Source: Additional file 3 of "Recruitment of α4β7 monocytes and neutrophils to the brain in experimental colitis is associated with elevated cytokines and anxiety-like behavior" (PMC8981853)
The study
The authors give C57BL/6J mice dextran sodium sulfate (DSS) in drinking water to induce colitis, and on day 7 use intravital microscopy to examine how leukocytes interact with the endothelium of brain vessels and whether integrins are involved.

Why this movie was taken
It tests the integrin α4β7. Female colitic mice received an intraperitoneal antibody 18–22 h before imaging. Top panel: "Colitis + IgG2a", isotype control. Bottom panel: "Colitis + anti-α4β7". Rhodamine-6G, injected intravenously, labels all leukocytes; the signal is shown in greyscale. Pial vessels over the parietal cortex were imaged in anaesthetised mice through thinned skull (spinning disk confocal, 20X water objective). The authors define rolling cells as moving slower than an erythrocyte, and adherent cells as stationary for at least 30 s. Stated frame rate 7 frames per second (not specified whether acquisition or playback); no printed clock. Scale bar 25 µm.

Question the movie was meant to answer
How do leukocytes behave in brain vessels of colitic mice given each antibody, and does their behaviour differ between the two treatments?

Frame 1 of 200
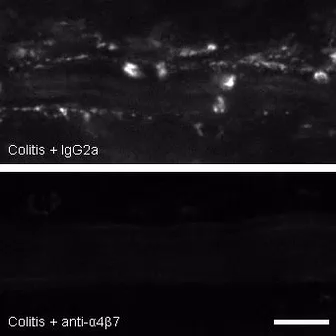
Each panel shows a pial vessel, probably a venule, carrying blood over the cortex: about 21–23 µm wide in the control panel and about 28 µm in the anti-α4β7 panel. Healthy brain endothelium is known to capture few leukocytes. Inflammatory signals, here potentially arising from the colitic gut, can make it display selectins and integrin ligands such as VCAM-1. Selectins support fast, reversible tethering, and integrins slow the cells and arrest them. α4β7 is best known for homing lymphocytes to gut through MAdCAM-1, but it can also bind VCAM-1 (PMC3166318), so the experiment asks whether it helps leukocytes hold on to brain vessels too.

In the control vessel, several rhodamine-6G-labelled leukocytes, roughly 6–8 µm across, already lie within or along the vessel. Their compact outlines suggest they are slowed or stopped, since free-flowing cells should smear into streaks, but one frame cannot separate rolling from adhesion. The granular signal along the walls is probably dye taken up by endothelial or perivascular cells, perhaps with some platelets.

In the anti-α4β7 vessel, the faintly outlined lumen holds no distinct leukocyte. This fits reduced capture, but the whole panel is much dimmer, so dye loading, display settings or a chance gap between passing cells could contribute.

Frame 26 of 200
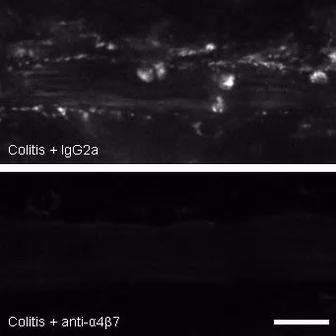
In the control vessel, one leukocyte goes from moving to held. Between the first frame and about frame 5 it advances roughly 6 µm, about one cell length, then stops beside a neighbour that had barely moved and stays there through frame 26. This looks like the end of a roll: the cell was probably slowed by selectin or α4-integrin bonds, then arrested by activated integrins, perhaps helped by the neighbour's body blocking its path or sheltering it from shear. The other luminal leukocytes hold their positions while faint streaks, probably fast-moving blood cells, come and go around them, so flow continues and the held cells are resisting it. If 7 frames per second is the acquisition rate, this interval is only about 3.6 s, far short of the 30 s adhesion criterion.

The anti-α4β7 vessel still captures no distinct leukocyte. That makes a chance gap somewhat less likely, but its dimness remains a limitation.

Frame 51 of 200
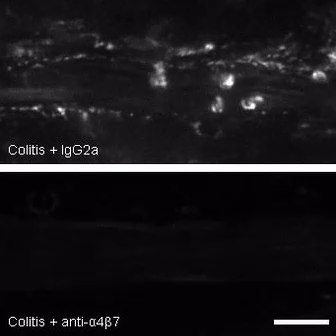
In the control vessel, one leukocyte lets go of its resting place while another is caught. The cell that had stopped against its neighbour only creeps until about frame 46, then swings around it by roughly 6–7 µm in five frames and ends on its lumen-facing side, while the neighbour stays put. The earlier note called this integrin arrest, but it now looks like a pause: flow probably broke some bonds, while contact with the neighbour or the wall kept the cell from washing away.

A bright leukocyte enters upstream toward the opposite wall at frame 44, smears into a streak at 45 and is lost at 46. At frame 47 a blur spans both sides of a held cell near that wall, about 70–80 µm farther on, and by frame 48 a sharp, curved, two-part cell sits just downstream of it, moving only about 4 µm in the next three frames. If these are the same cell, it fell from a few hundred µm/s to about 10 µm/s (taking 7 frames per second as the acquisition rate) as it passed the held cell. Collision with that cell, shelter in its lee, or bonds on the wall beyond could each have caught it.

The anti-α4β7 vessel still holds no distinct leukocyte; its faint, changing streaks suggest blood continues to flow.

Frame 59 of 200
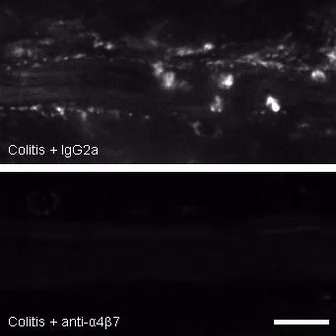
In the control vessel, the newcomer proves to be a roller, held weakly enough to keep moving. It travels about 10 µm downstream near the opposite wall, roughly 8 µm/s if 7 frames per second is the acquisition rate, while blood-borne streaks appear and vanish too quickly to follow. Its curved, two-part signal stays together and turns in the direction expected for rolling along that wall. Bonds are probably breaking at its rear as new ones form ahead, through selectins and perhaps α4 integrins; tumbling in near-wall shear could contribute.

The lumen-facing cell of the pair also slips about 5 µm downstream, gradually, while its wall-side neighbour stays put. Flow is probably peeling it around that anchor, supporting a weak pause rather than firm arrest. The other held leukocytes do not shift, so different strengths of attachment coexist in one vessel.

The anti-α4β7 vessel still shows no distinct rolling or held leukocyte, only faint changing streaks.

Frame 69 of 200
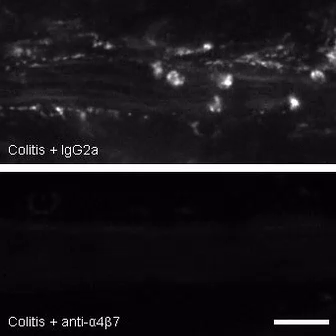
In the control vessel, the roller is truly turning over as it travels, rather than sliding. It advances another 9–10 µm downstream along the same wall, and its two-part signal rotates with the lumen-facing part leading, about a third of a turn over the first 5–6 µm. A cell 6–8 µm across should turn about that much if it rolls with little slip. Its pace is uneven, nearly pausing around frames 66–67 before a quicker advance, probably as clusters of bonds hold and then fail.

The lumen-facing cell of the pair creeps about 3 µm farther, and a narrow gap now seems to separate it from its wall-side neighbour. Contact with the neighbour may therefore not be its only restraint; it may hold the endothelium itself or trail an unseen membrane tether. Another labelled cell slows here only for a moment: at frames 61–63 it shows between this cell and the wall and slips about 5 µm downstream, then at frame 64 it is probably the bright arc bending around the wall side of the next held leukocyte, and it is gone soon after. Its bonds, if any, could not hold it against flow. The held leukocytes stay put.

The anti-α4β7 vessel still shows no distinct rolling or held leukocyte.

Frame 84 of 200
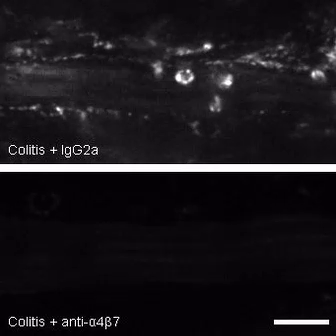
In the control vessel, two leukocytes roll at very different speeds, probably because different numbers of bonds hold them to the endothelium. The opposite-wall roller speeds up, covering about 13 µm by frame 74, roughly 18 µm/s if 7 frames per second is the acquisition rate, then leaves the field still beside the wall. Its brightest part passes from lumen-facing to wall-facing, so it keeps turning over. It may have reached endothelium with fewer selectins or higher shear; we do not see it arrest or detach.

The former partner of the wall-side cell creeps about 4 µm downstream at a nearly even 2 µm/s, and now lies clear of that neighbour. This makes it a slow roller gripping the endothelium itself, rather than a cell peeled around its neighbour as I suggested earlier, although an unseen tether remains possible. Its dye pattern becomes a ring, probably cytoplasm around an unstained nucleus as the cell turns. The other held cells stay fixed.

The anti-α4β7 vessel shows only faint changing streaks, with no distinct rolling or held leukocyte.

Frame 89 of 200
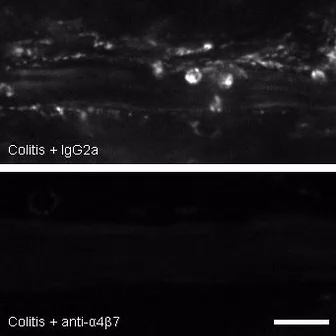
In the control vessel, the slow roller now moves between two and three times faster, so its bonds are probably failing sooner while new ones still form in time to hold it at the wall. It covers about 4 µm in five frames, roughly 5–6 µm/s if 7 frames per second is the acquisition rate, whereas the same distance took the previous fifteen. Its dye-rich side fills in and its dim centre, probably the nucleus, shifts, suggesting that it turns as it rolls. Its former neighbour stays fixed well behind it, which weakens the unseen-tether idea and supports direct grip on the endothelium.

A new leukocyte enters from upstream at frame 88 and advances only slightly by frame 89. It stays sharp while blood streaks past, so something slows it, perhaps bonds on the near or far face of the tube because it overlies the lumen. Two frames cannot tell rolling from a brief tether.

The other held cells do not shift, and the anti-α4β7 vessel still shows no distinct rolling or held leukocyte.

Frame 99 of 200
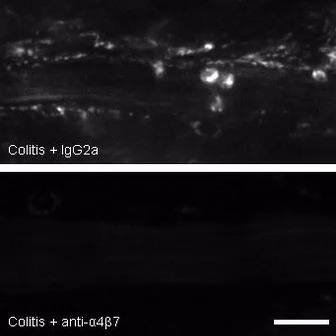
In the control vessel, the slow roller turns over steadily along the endothelium until it reaches a held leukocyte. It covers about 7 µm at a nearly constant pace, roughly 5 µm/s if 7 frames per second is the acquisition rate. Its dye-rich part swings from upstream, through the lumen-facing side, to downstream, about a quarter turn or slightly more. That direction fits the nearby wall holding one side while flow carries the lumen side forward, probably as rear bonds break and new ones form ahead.

By frame 99 the two cells touch or nearly touch, but the held cell has not been displaced, so it probably has stronger integrin adhesion. Whether contact slows the roller is not yet visible.

The cell that entered upstream is already gone by frame 90. It was probably swept away after a brief tether, although it may have left focus.

The anti-α4β7 vessel still shows no distinct rolling or held leukocyte, only faint changing streaks.

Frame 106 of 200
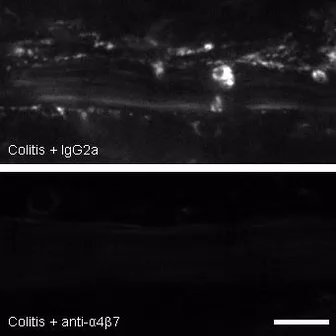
In the control vessel, contact with the held leukocyte slows the roller only briefly; it then squeezes past on the side nearest the wall. It advances about 0.5 µm per frame through frame 103, then roughly twice that, covering about 6 µm in all (about 3.5, then 8 µm/s if 7 frames per second is the acquisition rate). The contact probably resisted it until flow carried it around the obstruction. By frame 106 the two outlines overlap, so the cells are probably at slightly different depths on the curved wall, or soft enough to deform against each other.

The held cell stays put despite this contact and the continuing flow, supporting stronger adhesion, probably through activated integrins. The roller's dim centre and dye-rich leading side remain visible, but overlap obscures further turning.

The anti-α4β7 vessel still shows passing streaks, including faint ones along its wall, but no distinct rolling or held leukocyte.

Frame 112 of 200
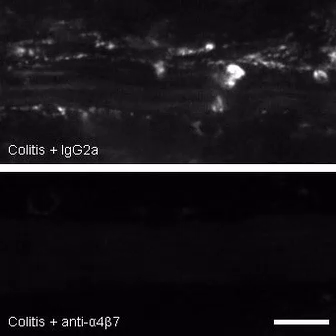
In the control vessel, the roller clears most of the held leukocyte and keeps rolling, so the collision neither arrests it nor sweeps it off the endothelium. Its leading edge advances about 5–6 µm at a fairly even 1 µm per frame, roughly 6–7 µm/s if 7 frames per second is the acquisition rate. The resistance met at first contact has therefore largely gone, and bond turnover against the wall probably sets the pace again.

The dye-rich part of the roller seems to shift from downstream toward the wall-facing side as the ring opens. That is the direction expected if it is still turning over, although deformation or overlap could also change this pattern.

The held cell's bright lumen-facing part stays in place as the roller slides past. Its attachment outlasts both flow and contact, as do those of the other held leukocytes.

The anti-α4β7 vessel shows faint changing streaks, but still no distinct rolling or held leukocyte.

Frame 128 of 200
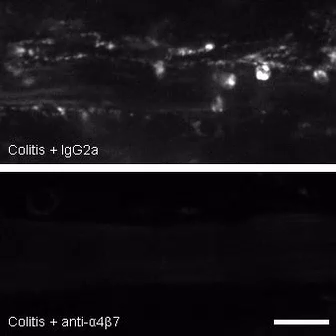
In the control vessel, the roller separates fully from the held leukocyte and keeps rolling on the endothelium. It covers about 12–13 µm, averaging 5–6 µm/s if 7 frames per second is the acquisition rate, and is perhaps slightly slower at the end. Its smaller dye-rich lobe moves from the downstream side to the wall-facing side while the larger lobe swings from upstream to lumen-facing. This is about a third of a turn in the expected direction, so the dye shift in the last note was probably turning, not just overlap. Slip-free rolling would give nearly half a turn, so the cell may also slide, or turn obliquely.

The held cell, now uncovered, has not moved; contact did not dislodge it. Two more leukocytes slow down upstream. One enters beside the same wall at about frame 122 and advances 4–5 µm by frame 128, probably a second roller. The other appears a few micrometres lumenward at frame 124 and hardly shifts, so it is probably tethered to the near or far face of the tube.

In the anti-α4β7 vessel, faint streaks pass near the walls, but no distinct leukocyte is seen rolling or held.

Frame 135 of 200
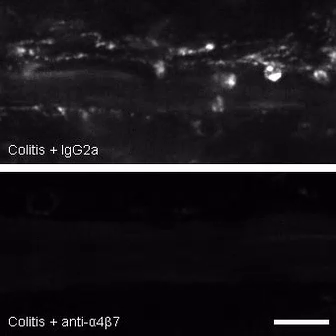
In the control vessel, the roller keeps turning over along the endothelium, with less apparent slip than before. It advances about 4–5 µm, or roughly 4–5 µm/s if 7 frames per second is the acquisition rate, so it may have slowed slightly. Its small wall-facing lobe swings from the downstream to the upstream side, while the large lumen-facing lobe moves the other way. This is about a sixth of a turn, close to the fifth expected for a cell this size rolling without slip. Bonds probably fail at its rear about as fast as new ones form ahead.

Upstream, the second roller catches up with the tethered cell. It advances about 6 µm along the wall, while the other holds within 1 µm until about frame 131 and then shifts 1–2 µm downstream as their outlines meet. By frame 135 they can no longer be told apart, so contact may have pushed the weakly held cell loose, or the two overlap in depth. The other held leukocytes do not shift.

The anti-α4β7 vessel still shows only faint passing streaks, with no distinct rolling or held leukocyte.

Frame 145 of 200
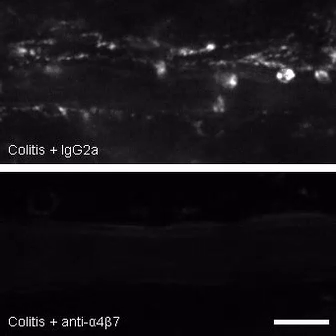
In the control vessel, the second roller goes on alone after meeting the tethered cell, so the encounter did not arrest it. From frame 136 a single blurred, cell-sized signal lies close to the wall; it advances steadily by about 8–9 µm, roughly 6 µm/s if 7 frames per second is the acquisition rate. The tethered cell no longer shows at its old position. It was probably swept off, although it could be travelling hidden behind the roller. The blur suggests the roller lies slightly above or below the focal plane on the curved wall.

The established roller continues at about 4 µm/s, covering roughly 5–6 µm. Its small lobe swings from wall-facing to upstream and the large one from lumen-facing to downstream, about a fifth of a turn. That nearly matches slip-free rolling, as expected if bonds to the wall brake it. It is now closing on the next held leukocyte, which stays put, as do the others.

In the anti-α4β7 vessel, a brighter streak runs along one wall at frame 145, probably fast-flowing blood cells; no distinct leukocyte is seen rolling or held.

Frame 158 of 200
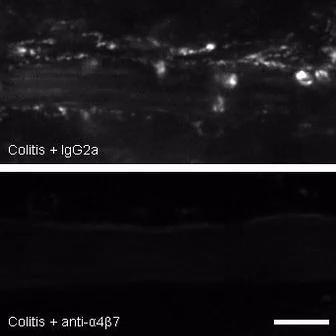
In the control vessel, the established roller brakes and then lurches forward, showing how unevenly its grip on the endothelium gives way. It covers about 8 µm in all, but creeps and almost pauses around frames 154–156. It then jumps roughly 3 µm in two frames (about 10 µm/s if 7 frames per second is the acquisition rate), probably as a strong cluster of bonds fails; in other work, rolling neutrophils speed up suddenly when a load-bearing tether breaks (PMC8230032). The small lobe swings from upstream through lumen-facing to downstream while the large one passes along the wall side, a bit over a third of a turn and close to slip-free rolling. It now almost touches the next held leukocyte, which has not shifted.

The blurred cell upstream keeps advancing along the same wall, about 17 µm, which strengthens its reading as a second roller. It speeds up to roughly 10 µm/s, so its bonds may be fewer, and dims late on, perhaps as it shifts in depth on the curved wall.

The anti-α4β7 vessel still shows only transient faint streaks, mostly along one wall, with no distinct leukocyte rolling or held.

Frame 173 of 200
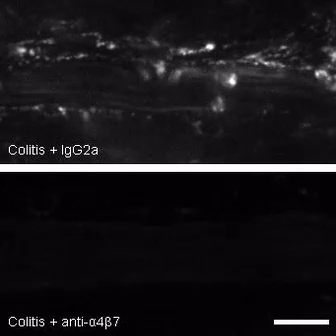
In the control vessel, the established roller is held back by its contact with the next held leukocyte, then breaks past it on the lumen side. It creeps only about 3 µm through frame 168 (roughly 2 µm/s if 7 frames per second is the acquisition rate), then jumps 6–7 µm by frame 171 and is leaving the field by frame 173. Swinging lumenward probably exposed it to faster flow and broke bonds, although it remains slow enough to outline. The held cell has not shifted, again suggesting firmer adhesion. The other held cells also remain, but on that timing about 25 s have passed, still short of the 30 s criterion.

The second roller advances about 24 µm, roughly 11 µm/s, to another held leukocyte. A second blurred signal just beyond that cell at frame 173 has a long streak ahead of it; it is probably a fast cell, because one frame earlier a smear crosses the roller and curves around the lumen side of the held cell.

The anti-α4β7 vessel shows intermittent wall-side streaks, but no distinct rolling or held leukocyte.

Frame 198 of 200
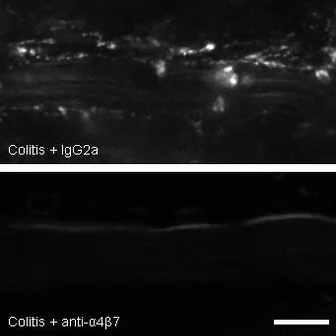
In the control vessel, the second roller passes one held leukocyte on its lumen side and reaches another, so a slow cell keeps moving where its neighbours stay anchored. It covers about 35 µm, averaging roughly 10 µm/s if 7 frames per second is the acquisition rate. It sharpens after frame 185, probably as the curved wall brings it into focus, and by frame 198 overlaps the second cell. The held leukocytes still do not move, but the movie lasts only about 28 s on that timing, just short of the adhesion criterion.

In the anti-α4β7 vessel, a labelled cell or short train of cells probably sweeps along the wall at frame 198, smeared over more than 100 µm. Spread within one frame, that implies flow near 1 mm/s rather than rolling. Labelled cells are therefore detectable despite the dimness, and a slowed one should look brighter. This fits poor capture after α4β7 blockade, although faster flow or differences between vessels could contribute.

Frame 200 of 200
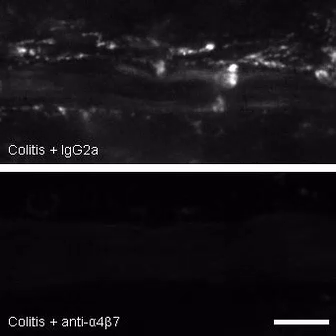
In the control vessel, the second roller comes to rest, at least for a moment, beside the held leukocyte as the movie ends. The wall-side bright part of their merged signal is the roller's own, since it can be followed in from upstream. It shifts only 1–2 µm by frame 199 and does not move into frame 200, while the held cell's bright part stays where it was. The roller therefore lies between the held cell and the wall, where contact with both could brake it; one motionless frame cannot show arrest. At frame 200 a blood streak bends lumenward around the upstream held cell, so that cell projects into the flow yet stays anchored.

In the anti-α4β7 vessel, the wall-side streak is gone one frame later, supporting fast transit rather than rolling. Over the movie, control leukocytes roll and hold, whereas none distinctly does so here. This fits α4β7 supporting capture, perhaps through VCAM-1. However, this is one vessel each, with differing brightness and possibly flow, and antibody given 18–22 h earlier could also act indirectly, by changing gut inflammation or circulating leukocytes.

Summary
Leukocytes leave the bloodstream in steps: selectins and α4 integrins can tether and slow them, and activated integrins can arrest them. The control vessel shows several grip strengths at once. At 7 frames per second, if that is the acquisition rate, the movie lasts about 28 s.

One leukocyte moves, pauses beside a neighbour from about frames 5–46 (1–6.5 s), then rolls past two held cells and leaves around frame 173 (25 s). It travels roughly 90 µm, often visibly turning over, probably as rear bonds break and front bonds form. A faster roller appears abruptly beside a held cell at frames 47–48 and crosses along the opposite wall until about frame 77 (7–11 s). Another enters at about frame 122 (17 s), meets a briefly tethered cell, and ends up beside a held cell at the close. Other cells slow for only a frame or two and are swept on. About four leukocytes hold position throughout despite flow and collisions, probably through activated integrins. In the anti-α4β7 vessel, blood keeps streaming past but no leukocyte is distinctly slowed.

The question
The movie answers this partly. After control antibody, leukocytes roll (frames 46–173, 48–77 and 122–200), and about four stay fixed (compare frames 1, 69, 106, 145 and 200). After anti-α4β7, none distinctly rolls or holds; the clearest labelled signal, at frame 198, sweeps through and is gone a frame later. Dimness alone is a poor explanation, because a slow cell with even a tenth of the signal of the main control rollers would stand out against this vessel's blood. The difference fits α4β7 supporting leukocyte capture in brain vessels during colitis. Blocking α4 integrins also reduces leukocyte–endothelial interactions in brain vessels of Alzheimer's model mice (PMC6700124).

It cannot establish the size or cause of the effect. There is one vessel per treatment, the blocked one is dimmer and wider (about 28 against 22 µm), and flow may differ. The roughly 28 s duration just misses the 30 s adhesion criterion, and systemic antibody could act through the gut or blood counts.

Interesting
1. Held leukocytes obstruct other cells and may help catch them. The main roller slows at first contact (frames 99–103), squeezes by wall-side, then creeps and breaks past another cell lumen-side (frames 158–171). A cell probably arriving at a few hundred µm/s drops to about 10 µm/s just past a held cell (frames 44–48). Contact may also loosen weak holds: a cell tethered at frames 124–131 is lost from view when a roller reaches it. The slowing is clear; recruitment rests on one event. Test whether new captures cluster beside held cells, and block leukocyte PSGL-1 or L-selectin.

2. The main roller stutters, ranging from near-pauses to about 10 µm/s away from collisions while turning with little apparent slip. Few, clustered bonds or breaking membrane tethers could explain this; jerky, tumbling rolling with sudden speed-ups on tether loss is known for neutrophils (PMC8230032). Uneven endothelial ligand or collisions could too. I am moderately confident of the motion, less of its cause. Test with faster imaging, cell-type markers, and P-selectin or VCAM-1 blockade given during rolling.

3. Granular dye lines the control vessel but is barely visible in the blocked one. It could be endothelial or perivascular uptake, or platelets supporting capture; unequal loading or display is at least as likely. The paper's companion movie shows fainter granules along the vessel of a mouse without colitis, so they need not mark capture. Confidence is low. Test with CD31, CD206 and CD41 labels, matched exposure, and the same vessel before and after acute antibody.

